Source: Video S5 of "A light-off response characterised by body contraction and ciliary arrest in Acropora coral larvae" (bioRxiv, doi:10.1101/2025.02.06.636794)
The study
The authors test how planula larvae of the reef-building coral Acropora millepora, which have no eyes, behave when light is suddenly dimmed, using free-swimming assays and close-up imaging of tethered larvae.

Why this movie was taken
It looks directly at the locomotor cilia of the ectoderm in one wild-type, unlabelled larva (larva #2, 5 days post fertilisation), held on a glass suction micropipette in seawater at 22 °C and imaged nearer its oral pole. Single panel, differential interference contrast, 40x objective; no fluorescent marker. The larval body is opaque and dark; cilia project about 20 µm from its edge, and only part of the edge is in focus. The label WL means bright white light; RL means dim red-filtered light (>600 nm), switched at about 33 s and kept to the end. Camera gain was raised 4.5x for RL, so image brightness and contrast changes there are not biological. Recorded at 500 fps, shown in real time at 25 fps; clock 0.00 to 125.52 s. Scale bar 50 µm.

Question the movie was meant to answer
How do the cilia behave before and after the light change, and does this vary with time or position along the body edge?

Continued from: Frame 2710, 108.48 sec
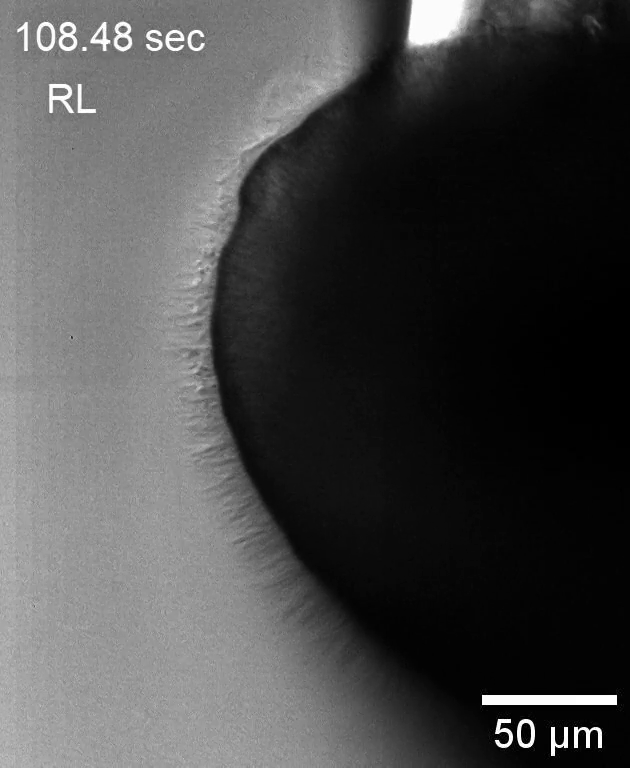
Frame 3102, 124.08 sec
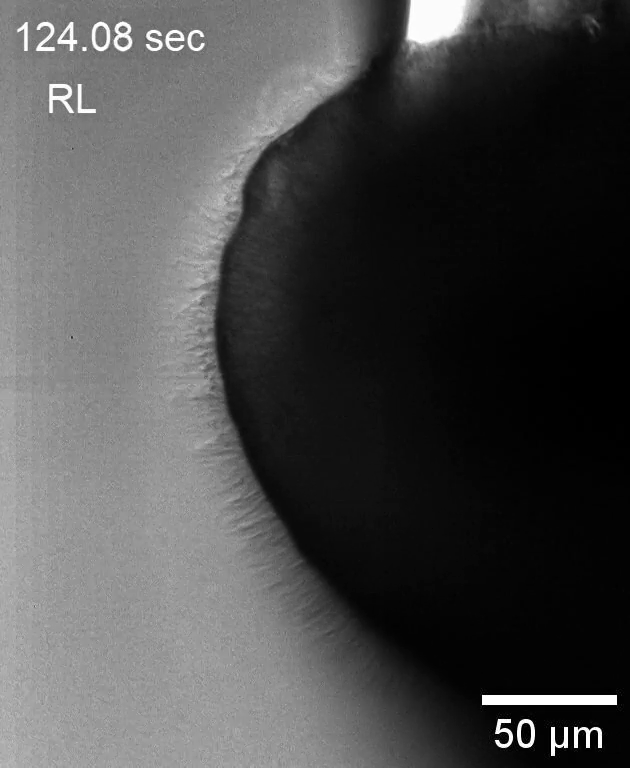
The larva now keeps two ciliary states along one body edge: beating has resumed from near the pipette to the mid-edge, while the far flank stays arrested about 91 s after dimming. Over the shoulder and bulge, cilia project at 116.16 and 118.80 s, lie more swept at 121.44 s, and are short and mixed at 124.08 s. Mid-edge tufts keep regrouping among short, bent cilia, with as much change between quarter-second samples as before the arrest. The flank keeps its parallel, outstretched fringe in every sample, so much of it has held for at least 35 s.

The border between beating and arrested cilia barely moves now, staying at the lower mid-edge. Recovery therefore is not simply travelling down the edge behind the arrest; inhibition probably lasts longer in some regions, through local differences in photoreceptor adaptation, second-messenger clearance or ciliary sensitivity.

Two particles beside the mid-edge at 118.80 s are absent a quarter of a second before and after. Such a quick passage fits renewed flow past the beating cilia, although they could also have crossed the focal plane.

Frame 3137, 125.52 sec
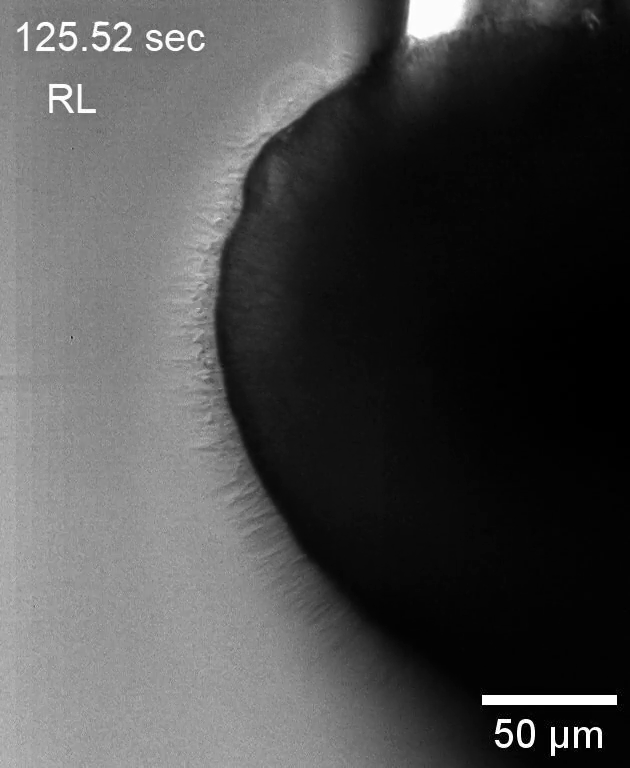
The larva ends the recording with cilia beating from near the pipette to the mid-edge and arrested on the far flank, about 92 s after dimming and still in red light. Over the bulge and mid-edge, postures change between samples a quarter-second apart: long straight cilia project from the mid-edge at 125.04 s, a row of compact dots sits close to the surface by 125.28 s, and short, mixed tufts are back at 125.52 s. Dynein-driven bending is therefore very probably working across the mid-edge. The dots rearrange within this time, favouring curled or end-on cilia over trapped debris.

The flank cilia keep their parallel, outstretched fringe, shifting only slightly in slant, perhaps pushed by flow from beating neighbours. They have now held for over 35 s.

Inhibition thus begins after a long delay and ends locally. In a free larva, such uneven arrest would probably slow or turn swimming, but tethering prevents testing that here.

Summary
The planula swims with ectodermal cilia, whose dynein-driven bending pushes water along the body. With the larva held on a pipette, changes in that activity show directly as changes in ciliary posture. In white light (0-33 s), erect and bent cilia kept replacing one another along the edge, which fits continuous beating. Dimming to red light caused no immediate stop: postures kept changing as before until about 77 s. From about 77-78 s, 44-45 s after dimming, cilia near the pipette and along the upper mid-edge held an outstretched posture, probably arrested. The arrest then spread over the lower mid-edge by about 81 s and along the far flank, reaching the last cilia in focus by about 88 s. The body changed shape over the same seconds: the margin beside the pipette bulged outward by about 8-9 µm, the flank drew in by about 10 µm and the ectoderm became more translucent, probably a contraction. From about 85-88 s beating very probably resumed from near the pipette to the mid-edge, after a stop of only about 7 s. The flank stayed arrested to 125.52 s. A slow inhibitory signal that decays locally would explain this, but the movie does not show its molecules.

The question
The movie answers this partly: clearly for sequence and position, less so for cause. Cilia beat before dimming (mixed postures at 0.00 s) and for about 44 s afterwards (33.12 and 70.08 s), then probably arrest outstretched (78.72-88 s). The response varies in time and place, starting near the pipette, spreading to the far flank, and ending from near the pipette to mid-edge (125.52 s: mixed tufts there, parallel fringe on the flank). My samples cannot measure beat frequency, so a modest slowing before arrest, or very slow beating within the fringe, remains possible. One larva, with no constant-light control and with focus and shape changing during the arrest, cannot prove that dimming caused it. Another tethered larva in the study (Video S4) also stopped after dimming, but within about 5 s, and partly recovered, so the link is likely while the delay varies.

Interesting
1. The arrest edge slows as it spreads, from roughly 30 µm/s at mid-edge to about 12 and then 6-8 µm/s on the flank. That looks more like a diffusing signal than a self-renewing wave, but graded sensitivity could give the same pattern. I am fairly sure of the sequence and the slowing, but unsure of the mechanism. Calcium imaging, gap-junction blockers and dimming only one region would separate these.

2. Cilia stop outstretched and nearly parallel, not flattened, and the body changes shape within about a second of the first stop. Axonemal bending may be halted at a preferred point in the beat, and one slow signal may act on both cilia and muscle. I am confident of the posture and timing, less so of complete immobility or of contraction rather than tilt on the pipette. Kymographs from the 500 fps recording, a wider view of the whole body, and a muscle relaxant would test these.

3. Recovery near the pipette begins after about 7 s, under unchanged red light, while the flank holds for over 35 s, with a nearly fixed border between them. Adaptation or signal clearance may differ by region, though suction by the pipette could also matter. In *Platynereis* larvae, cilia stay closed only while their calcium is rising [PMC7017327]; a longer rise on the flank is one guess. I am sure of the difference, not of its cause. Repeating with other holding positions, longer recordings and a constant-light control would test it.

